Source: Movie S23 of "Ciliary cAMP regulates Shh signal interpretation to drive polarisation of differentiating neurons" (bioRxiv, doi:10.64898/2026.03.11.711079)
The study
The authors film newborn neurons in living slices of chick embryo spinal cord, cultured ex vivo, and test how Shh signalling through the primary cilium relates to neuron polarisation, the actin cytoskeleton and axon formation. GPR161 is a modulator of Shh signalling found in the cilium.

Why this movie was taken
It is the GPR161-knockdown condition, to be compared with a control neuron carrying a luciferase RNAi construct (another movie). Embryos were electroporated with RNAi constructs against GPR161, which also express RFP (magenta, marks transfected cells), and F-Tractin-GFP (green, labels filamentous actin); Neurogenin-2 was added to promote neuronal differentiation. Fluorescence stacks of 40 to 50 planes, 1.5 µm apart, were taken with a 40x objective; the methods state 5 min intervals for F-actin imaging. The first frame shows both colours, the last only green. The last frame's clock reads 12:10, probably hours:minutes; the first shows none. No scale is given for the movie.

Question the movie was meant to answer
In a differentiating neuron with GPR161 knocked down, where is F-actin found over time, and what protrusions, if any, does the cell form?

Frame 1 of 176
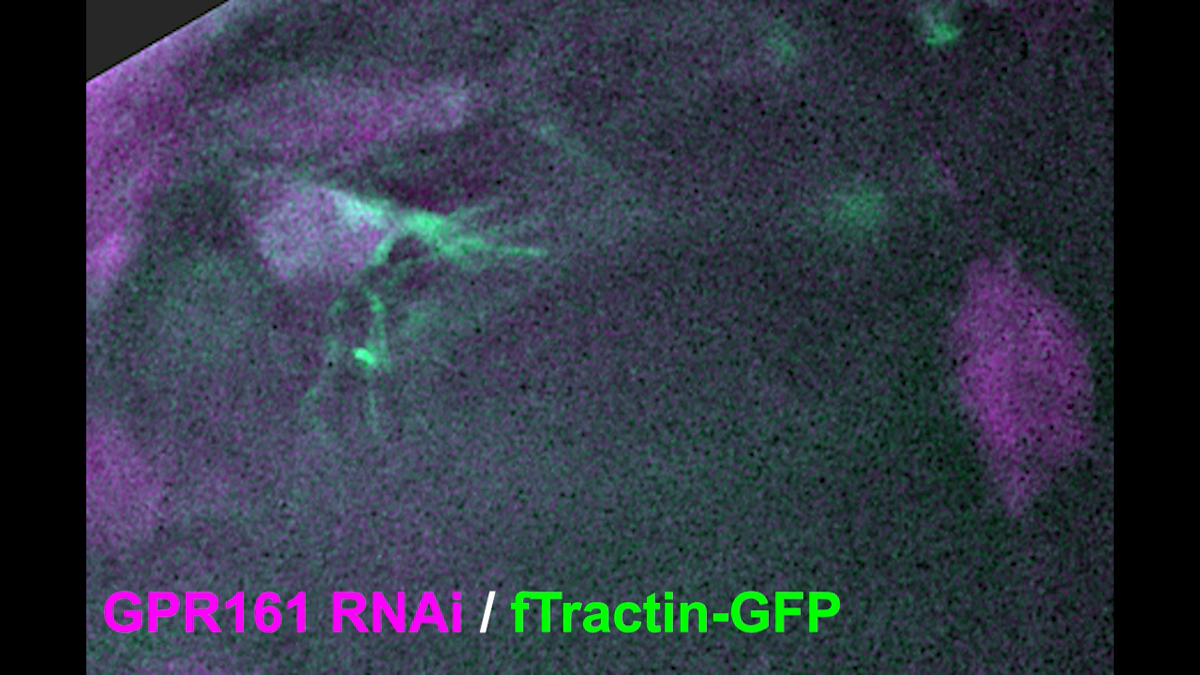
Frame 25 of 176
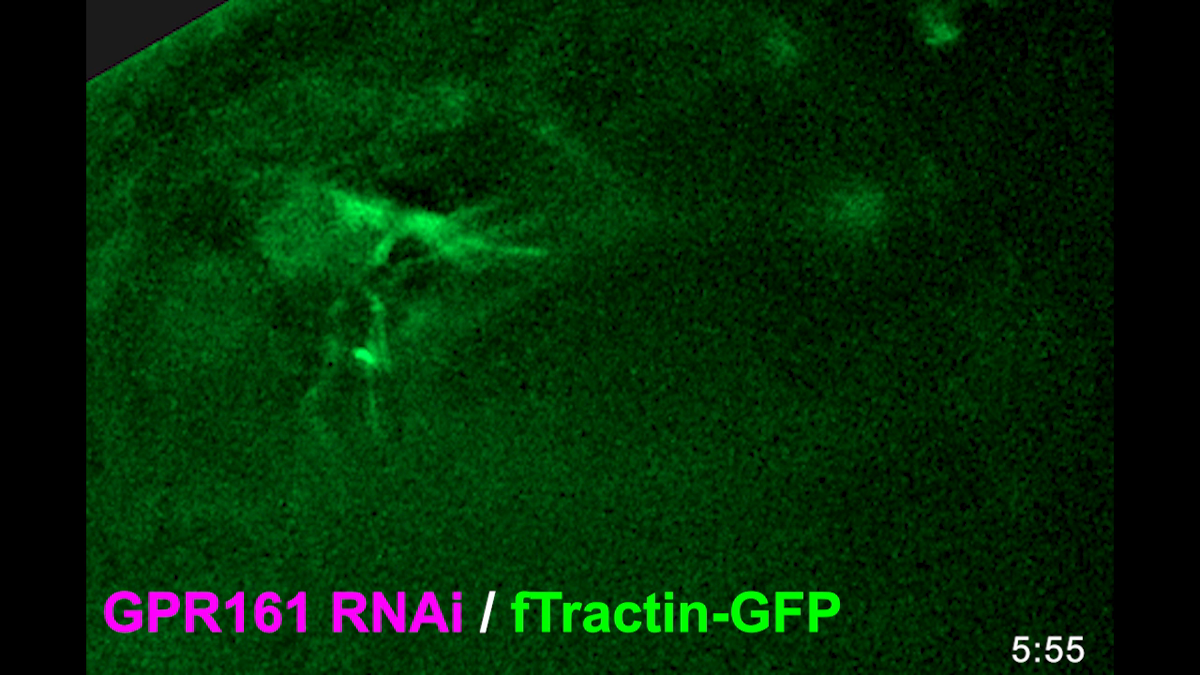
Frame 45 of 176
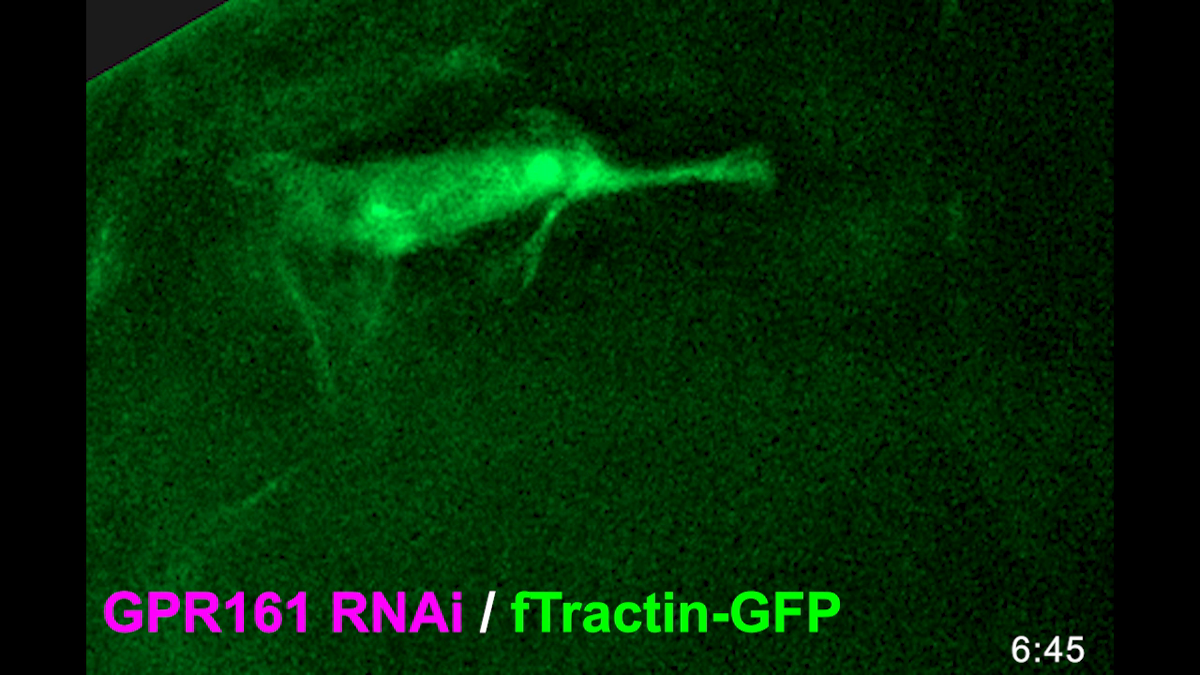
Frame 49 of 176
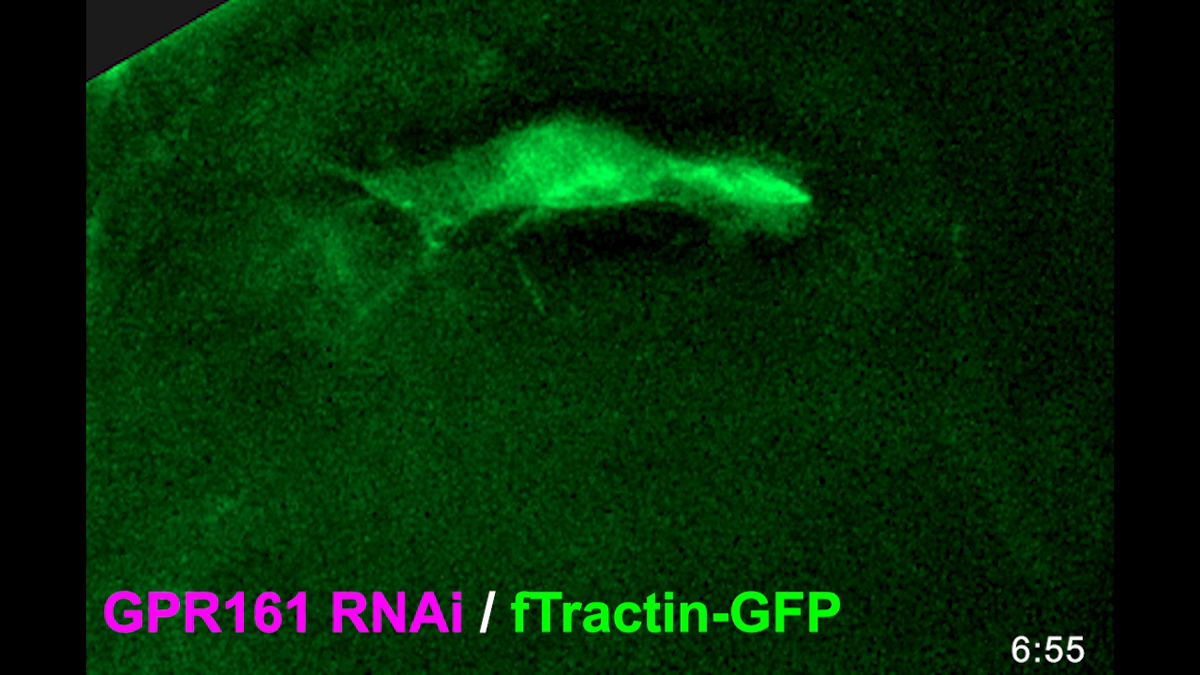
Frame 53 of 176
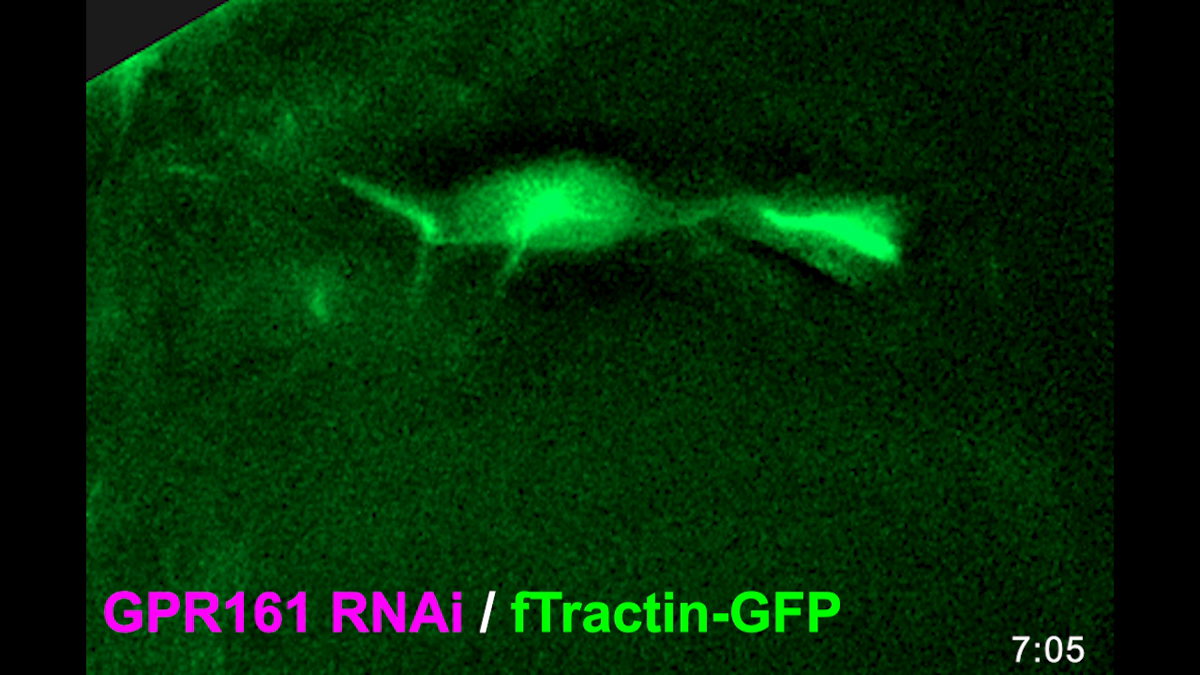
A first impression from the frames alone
Polarity switches, but the cell keeps returning to one axis: possible directional memory behind the instability. Seen: the first branched process and the growth cone-like process of 6:20 to 7:40 leave from one side of the soma. After excursions to the opposite pole (8:50 to 9:15) and the flank (9:20 to 10:00), and after the first process is lost from view, F-actin reappears on that same broad side. It appears as a bar at 10:05 to 10:20, a focus and process at 11:05 to 11:20, a fan at 11:35, and a filopodium at 12:00 to 12:10. Inference: knockdown may leave a directional bias intact while removing the ability to consolidate. The notes describe switching without a stable winner; this reading separates choosing a direction from stabilising a process. The bias could come from an external cue, from free space away from neighbours that lie on the other side, or from an internal landmark such as a centrosome or cilium. One cell with few events cannot exclude chance.

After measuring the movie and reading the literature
No sign of directional memory in unstable neuron
In this one filmed spinal cord neuron with GPR161 knocked down, actin-rich processes do form again on the side of the first process, but about as often on the opposite side, so the film gives no evidence that the cell remembers a direction.

The question was whether a GPR161-knockdown neuron that cannot keep an axon nevertheless keeps choosing one direction. The main test came out against it: in the one cell filmed, 2 of 16 new events from 9:50 on begin in the right sector, where the first process grew. The tests that would decide it, angles in many cells with tissue axes and a centrosome or cilium marker, cannot be run on these movies.

The events themselves are real. All 4 late right-side episodes the first reader named are visible: a bar at 10:05-10:20, a process at 11:05-11:20, a fan at 11:35 and a thin filopodium at 12:00-12:10.

What fails is selectivity. With a ring around the tracked soma and a threshold from 152 empty-tissue placements, the right sector is occupied in 22 of 29 late time points, the left in 19, up in 12, down in 11. Earlier the left is nearly as busy as the right, 42 against 45 of 47, because the cell is elongated with a leading and a rear process. Late onsets show no direction (p=0.61) and no axis (p=0.51). One of six settings gives axial p=0.048 with eight events, uncorrected.

Some results lean the other way. A stricter ridge detector gives right 9 and left 4 of 26 late points, though it misses faint left and downward processes visible by eye. The event linker hides one right filopodium, and haze near the soma may add false up and down peaks. The test is weak: it does not find memory and cannot exclude it.

Two details matter. The 10:05 bar sits where the first process has just tapered into the soma, so it may be the remains of a retraction. The soma moves about three cell lengths right and back, so 'the same side' is not a fixed patch of membrane. A faint downward tube from the lower-left soma is followed at 15 of 15 points from 10:35 to 11:45; its link to the flank outgrowth of 9:15-9:20 is inferred.

By eye, 0 of 2 perturbed cells (S3, S25) show a selective return. Both favour a broad sector, as do 2 of 2 controls (S14, S22).

The source paper already reports multiple unstable projections from several actin sites, and Figs 5A' and S6A' mark right, left and flank sites in this cell up to 10:00. Choosing a site and stabilising it were already separated in zebrafish spinal neurons. Directional memory is not supported; a tissue-given axis remains possible, and its cause is untested.

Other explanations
(a) Tissue bias (basal lamina, free space, apico-basal axis), about 0.2. For: neighbours lie on the left, cells in S3, S14, S22 and S25 each favour a sector, laminin orients axon emergence elsewhere, and the strict detector leans right. Against: left processes repeatedly grow towards the neighbours; tissue axes are not marked. Untested.
(b) Internal landmark or memory, about 0.05. For: right-side episodes at 10:20-10:40, 11:00-11:35, 12:00-12:10. Against: 2 of 16 late onsets on the right, as many returns elsewhere, no marker. In S5 the cilium of another knockdown cell shifts position at the edge of the RFP body, with no process direction to compare. Untested.
(c) Display or focus as the whole cause, about 0.05. For: dark halos and left-side haze make right-hand processes easier to see; fading and z-movement hide others. Against: the bright right process at 11:15-11:25 is real.

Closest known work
Nearest opened: PMC9638849 (passages), zebrafish spinal neurons in vivo. Transient protrusions in many directions narrow to a baso-ventral site; laminin is a positional cue; centrosome opposite. Same: site choice separable from stabilisation. Differs: normal cells, many measured, no GPR161.
Opened: PMC3087191 (passages), retinal ganglion cells. Without laminin, neurites extend and retract and a kinesin marker oscillates until one stabilises. Same: switching without a winner. Differs: retina, laminin loss.
Abstract in search only: PMC3173449 (second neurite opposite the first), PMC10695954 (ciliary cAMP/cGMP and interneuron polarity), PMC12309678 (GPR161 in neuronal migration), PMC7252506 (cilium remodelling in chick neural tube).
Left as new: nothing established; only an untested possible axial bias in one knockdown cell.

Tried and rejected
First automatic mask swallowed haze or grabbed the rear process at 5:55-6:15 and 7:40-8:20; replaced by seeded masks. The ridge-minimum detector leaned right but missed visible left and downward processes; replaced by a radial-mean detector with an empty-tissue null. That null does not model haze near a soma. Event linking merges neighbouring branches, so counts are approximate. Signal inside the mask, such as the 10:05 bar, is not scored. Tissue drift and rotation were not removed. Other movies were judged by eye. A 2.5 h life for the flank neurite was considered; only 10:35-11:45 is measured.

